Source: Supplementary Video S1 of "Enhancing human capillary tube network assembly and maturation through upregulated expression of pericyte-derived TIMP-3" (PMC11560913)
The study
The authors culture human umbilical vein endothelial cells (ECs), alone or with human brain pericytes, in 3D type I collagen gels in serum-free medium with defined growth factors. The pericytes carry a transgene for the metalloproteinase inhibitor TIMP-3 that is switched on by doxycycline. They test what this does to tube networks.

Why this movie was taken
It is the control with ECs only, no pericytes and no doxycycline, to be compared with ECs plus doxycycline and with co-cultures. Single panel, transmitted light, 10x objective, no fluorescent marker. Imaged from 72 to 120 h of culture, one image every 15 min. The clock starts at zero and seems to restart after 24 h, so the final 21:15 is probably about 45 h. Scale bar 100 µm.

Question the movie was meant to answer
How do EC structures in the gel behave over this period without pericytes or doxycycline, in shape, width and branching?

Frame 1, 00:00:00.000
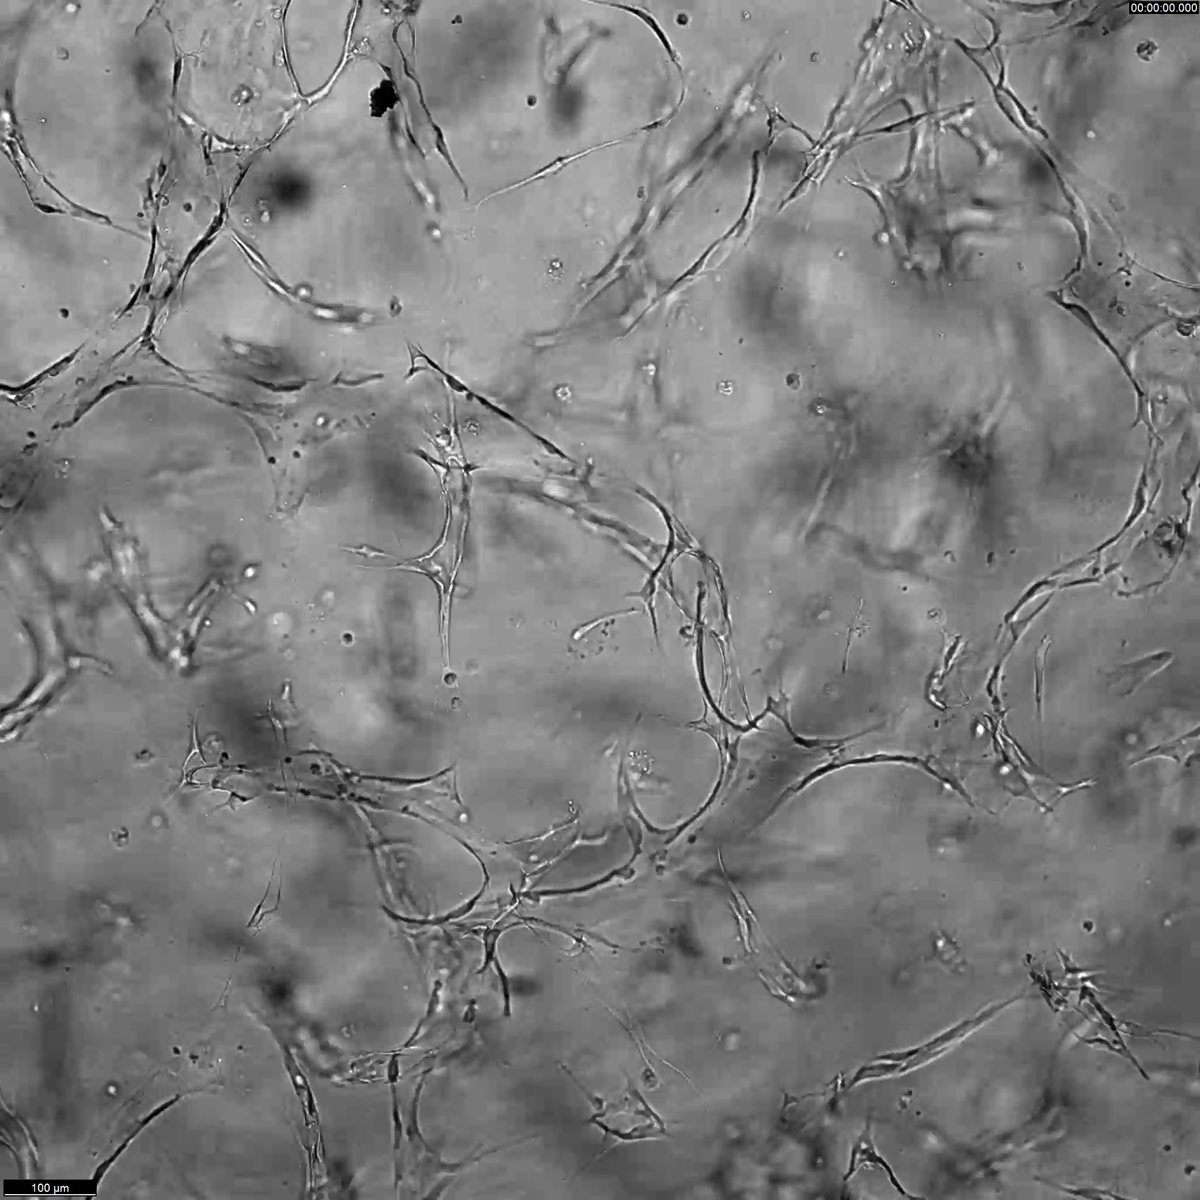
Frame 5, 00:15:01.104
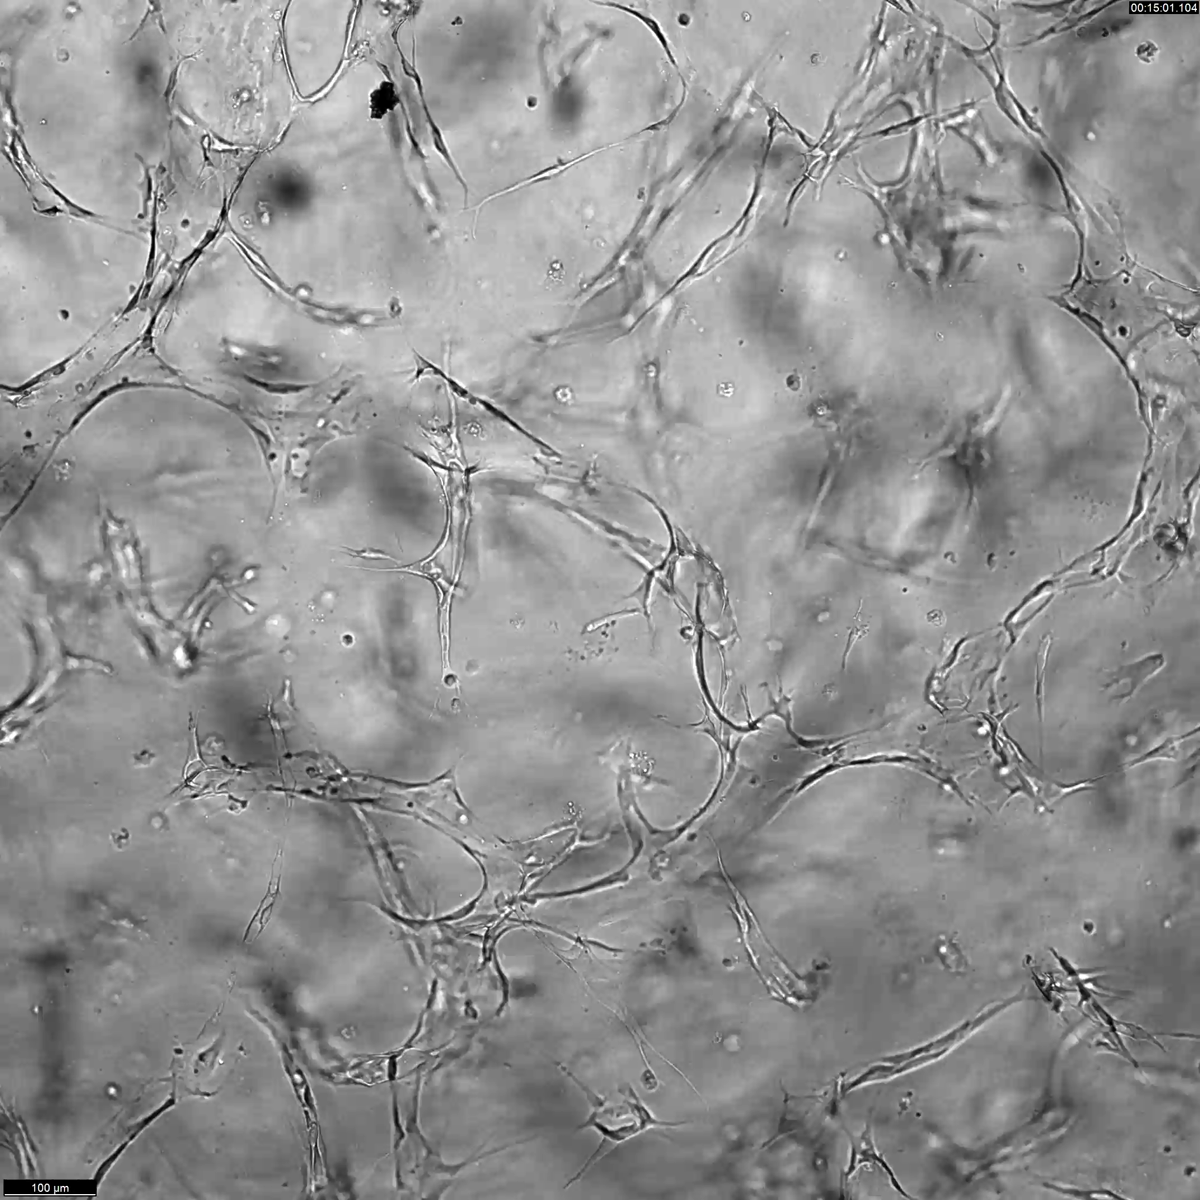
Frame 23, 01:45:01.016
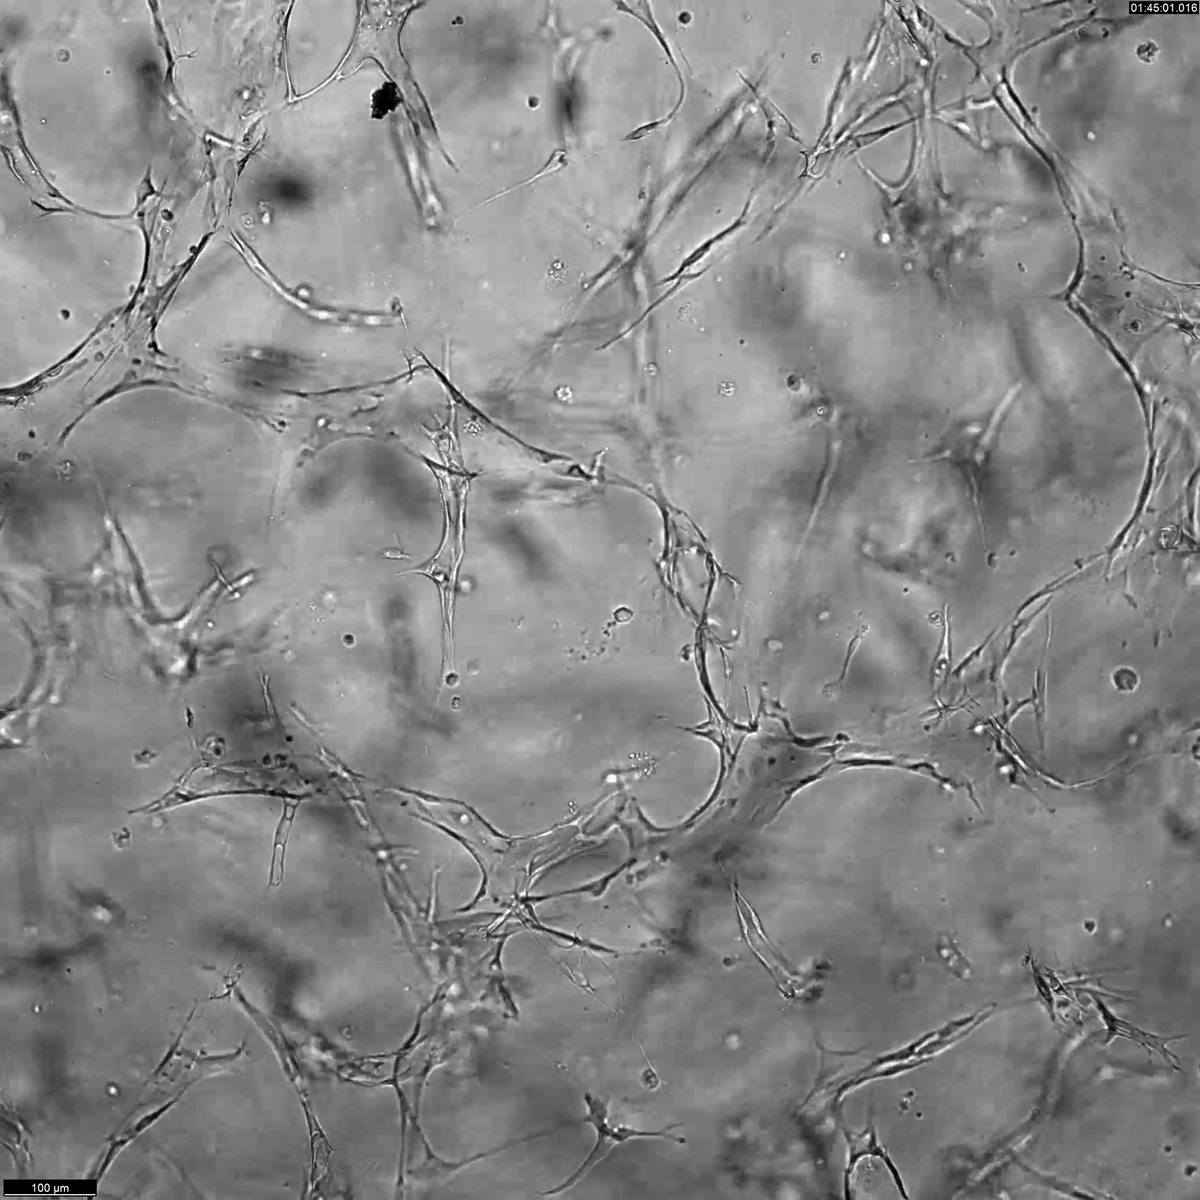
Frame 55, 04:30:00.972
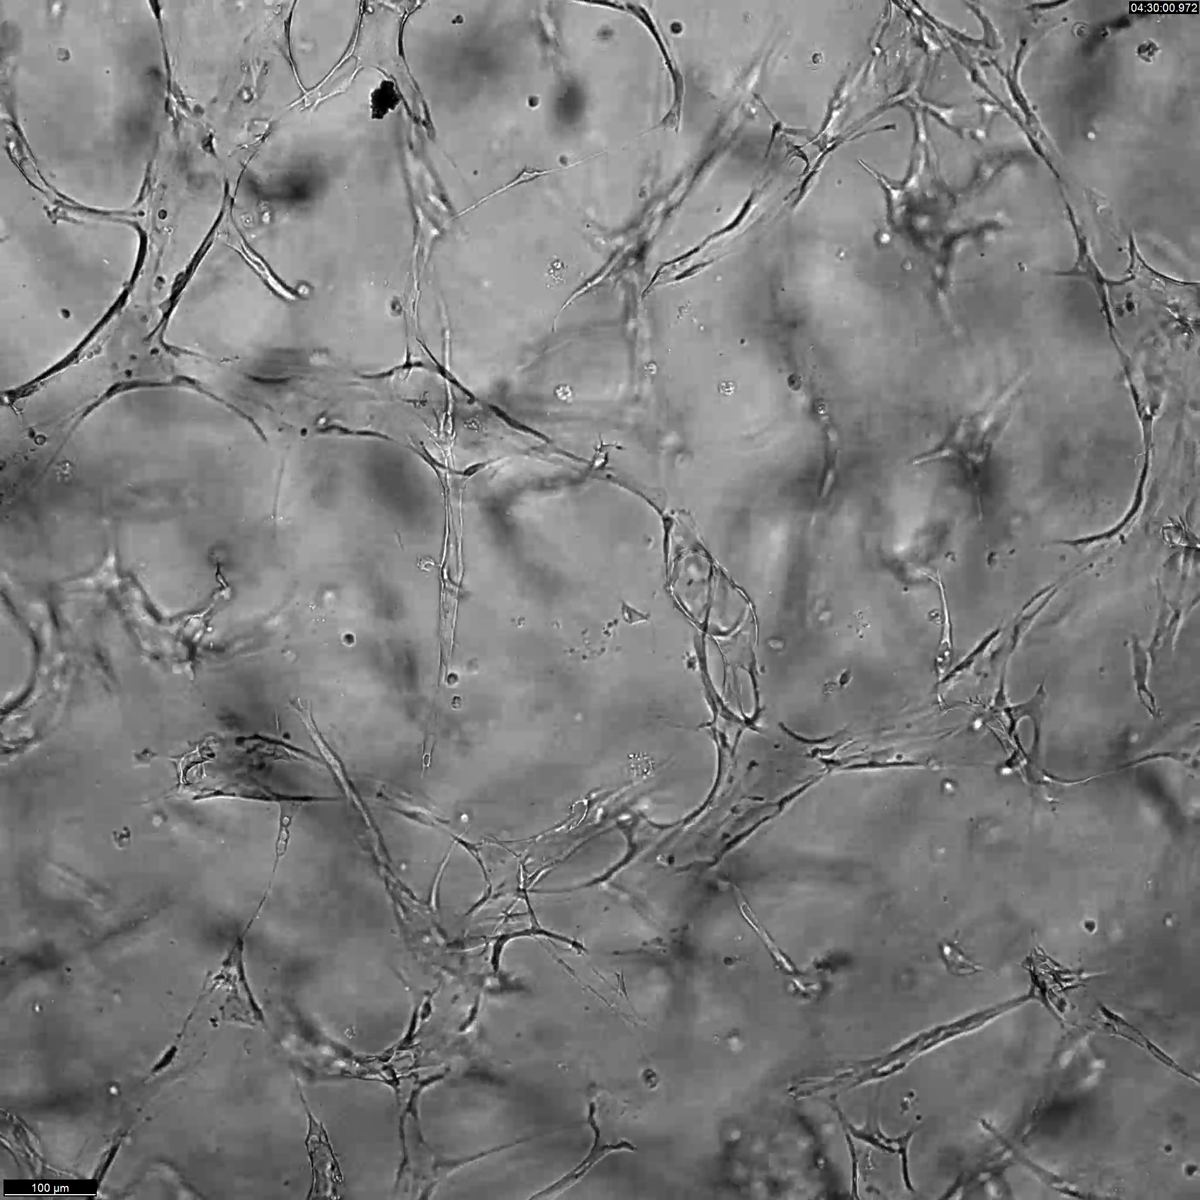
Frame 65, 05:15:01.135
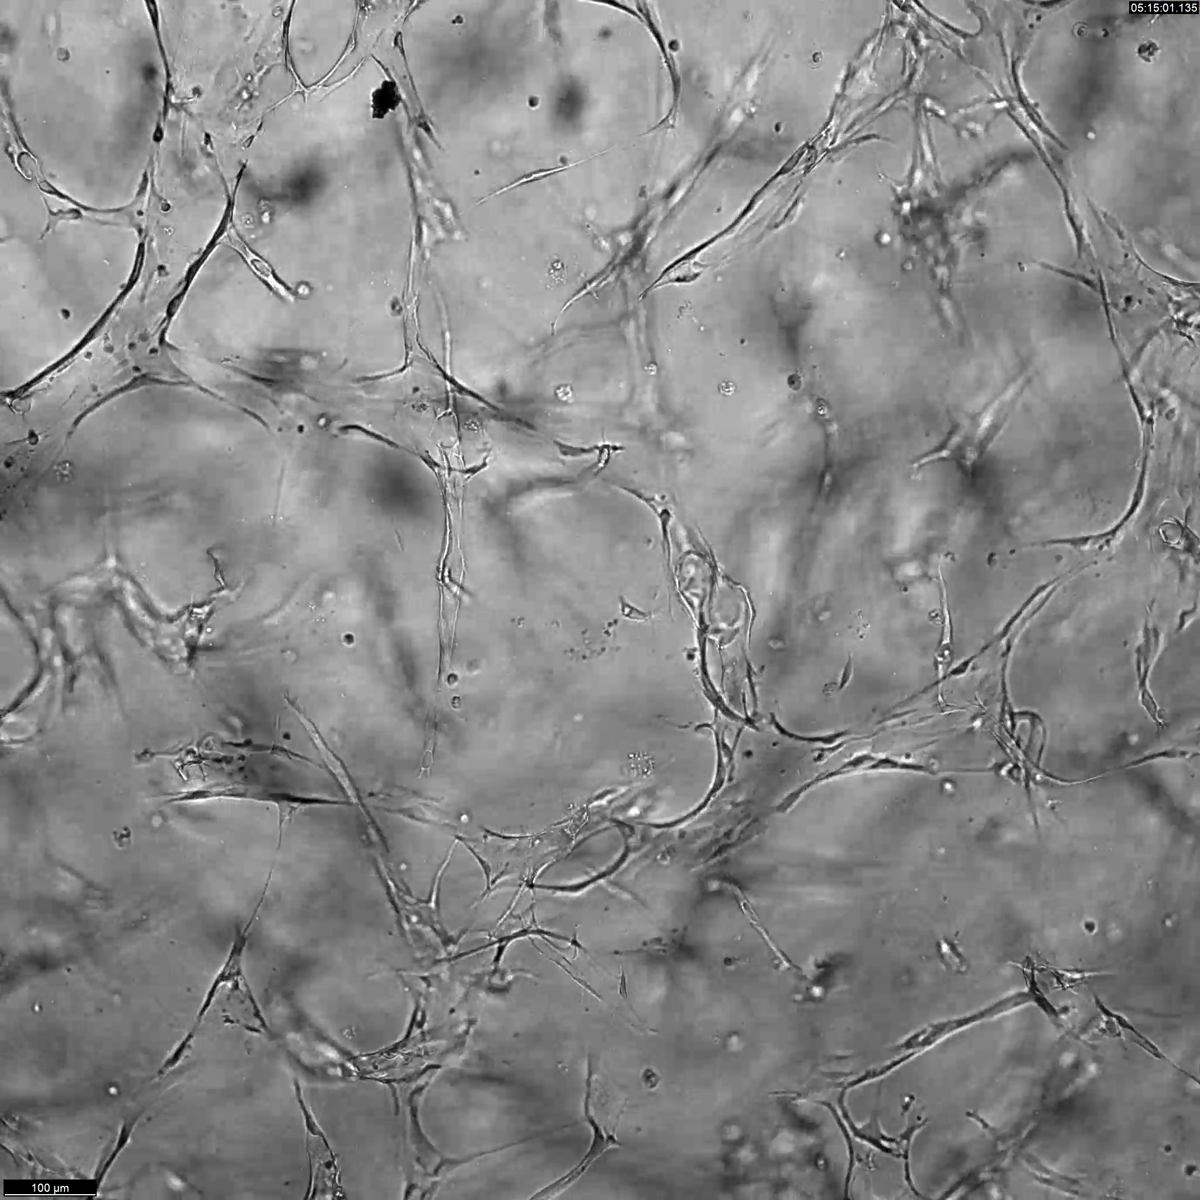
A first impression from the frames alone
Two different EC structures end in turn on one immobile body in the gel. Seen: at the start the curved blunt branch ends beside a small dark body. The branch withdraws, but a body stays at essentially that spot. After the blunt tube pulls down onto the bridge, its spiky side processes meet a knob there (about frames 94-203). When those cells leave, a small dark oval is exposed at the same place and stays to the end (about frames 401-545). The notes treat these as separate retractions. Inference: a cell remnant or a deposit of matrix or membrane may be a lasting adhesion site that unrelated sprouts use one after another. That would add point-like memory in the matrix to the tunnel-like memory already proposed. In the middle of the movie cells cover the body, so its continuity is inferred.

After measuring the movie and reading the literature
Cells pass a fixed speck, tethering not shown
One small speck stays fixed in the gel for the whole two-day movie, but of the two vessel-cell structures said to end on it one only stops beside it in a flat image and the other runs past it, and counts at similar specks in three movies do not establish that cell ends gather there.

What could not be tested comes first. There is no depth information, no stain for matrix or membrane and no force measurement, so contact and adhesion at this speck are inference at best. The statistical test came out mixed in the main movie and not significant for line endings in the other two.

Seen: endothelial cells keep extending and withdrawing in a gel littered with particles that do not move. One particle is the same object from first to last frame: the template match is 0.90 at zero displacement and the kymograph line is unbroken. That resolves the first reader's doubt in favour of continuity.

Of the two structures said to end on it, one does so in projection. The curved branch stops beside it at about frames 13-26 and withdraws by frame 31, but its tip is out of focus while the particle is sharp. A thin filament joins the particle at frames 22-24. The second structure is a sheet whose edge runs past the particle for most of a day; its side processes start below it and end freely to the left. The edge is straight to about 1 px at the strictest threshold, and later crosses the particle and returns without moving it.

Field-wide, at 16-19 px, bodies did not have significantly more lines than random points (44% against 40%) or more one-sided arrivals (71% against 69%); Video2 and Video3 agreed. Against this reading, repeat visits were nominally higher in all three movies, and a wider ring gave a clear excess in the main movie. Since controls there avoided other bodies and the bodies did not, the test was repeated with isolated bodies and matched controls. The repeat-visit share was then not significant in any of the three movies. One-sided arrival remained raised in the main movie (71% against 59% at the wider ring), but not significantly in Video2 or Video3; and lines were present less often at bodies than at controls in all three.

The source paper uses these movies to show wide, branching tubes; the passages searched and figures opened do not discuss such bodies. The nearest known matrix memory in this system is the guidance tunnel.

Conclusion: the fixed body is confirmed, "two structures end on it" holds for one of two in projection, and point-like memory is not supported. Chance proximity to debris is the best reading, about 75%, with a small effect not excluded.

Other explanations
1. Lasting adhesion site used in turn (about 8%). For: filament at frames 22-24, close contact for hours, one-sided excess in the main movie. Against: the second structure does not end there, no edge kink, body not moved, no significant ending excess in Video2 or Video3.
2. Shared history: debris shed where ECs once were, so both follow the same tracks or tunnels (about 12%). Would explain weak repeat visits without adhesion; not separable, since the body is already there at frame 1. The lower line presence at isolated bodies does not favour it.
3. Different bodies early and late: rejected.
4. Stage or registration artefact: rejected; other debris is fixed too.
5. Different depths: plausible for the curved branch, which is out of focus; untested. It is part of the best explanation.

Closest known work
Nearest opened: PMC9441561 (by keyword), review from the same model system; vascular guidance tunnels made by MT1-MMP let ECs migrate and remodel in existing spaces. Same: matrix-held memory. Differs: tunnels, not points.
PMC6863948 (opened by keyword): empty basement-membrane sleeves in rat cornea not reused after 30 days; cites earlier work reporting reuse. Same: are remnants reused. Differs: in vivo, whole sleeves.
PMC9786993, PMC10397319 (abstracts only): migrasomes on retraction fibres. Differs: this body predates the retraction seen.
Searches on debris or particles as sprout guides gave no direct match. Left as new: only the untested idea of point-like footholds; nothing established.

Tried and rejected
Skeleton-endpoint test: strong apparent enrichment (26% against 12%), but the overlay shows outlines of the bodies themselves counted as endpoints; replaced by ring tests. Small planted control undetectable; larger ones run. Edge tracing too noisy, earlier attempt without output; redone. Wider ring gave a strong excess, but with a neighbour bias; redone with isolated bodies and matched controls (every fourth time point, 40 control sets). The target ranks 4th of 46 for one-sided contact (70% of samples), yet the visit counter scores one merged episode there. Several ring sizes and measures were tried without multiple-testing correction; controls are not matched for focal plane.

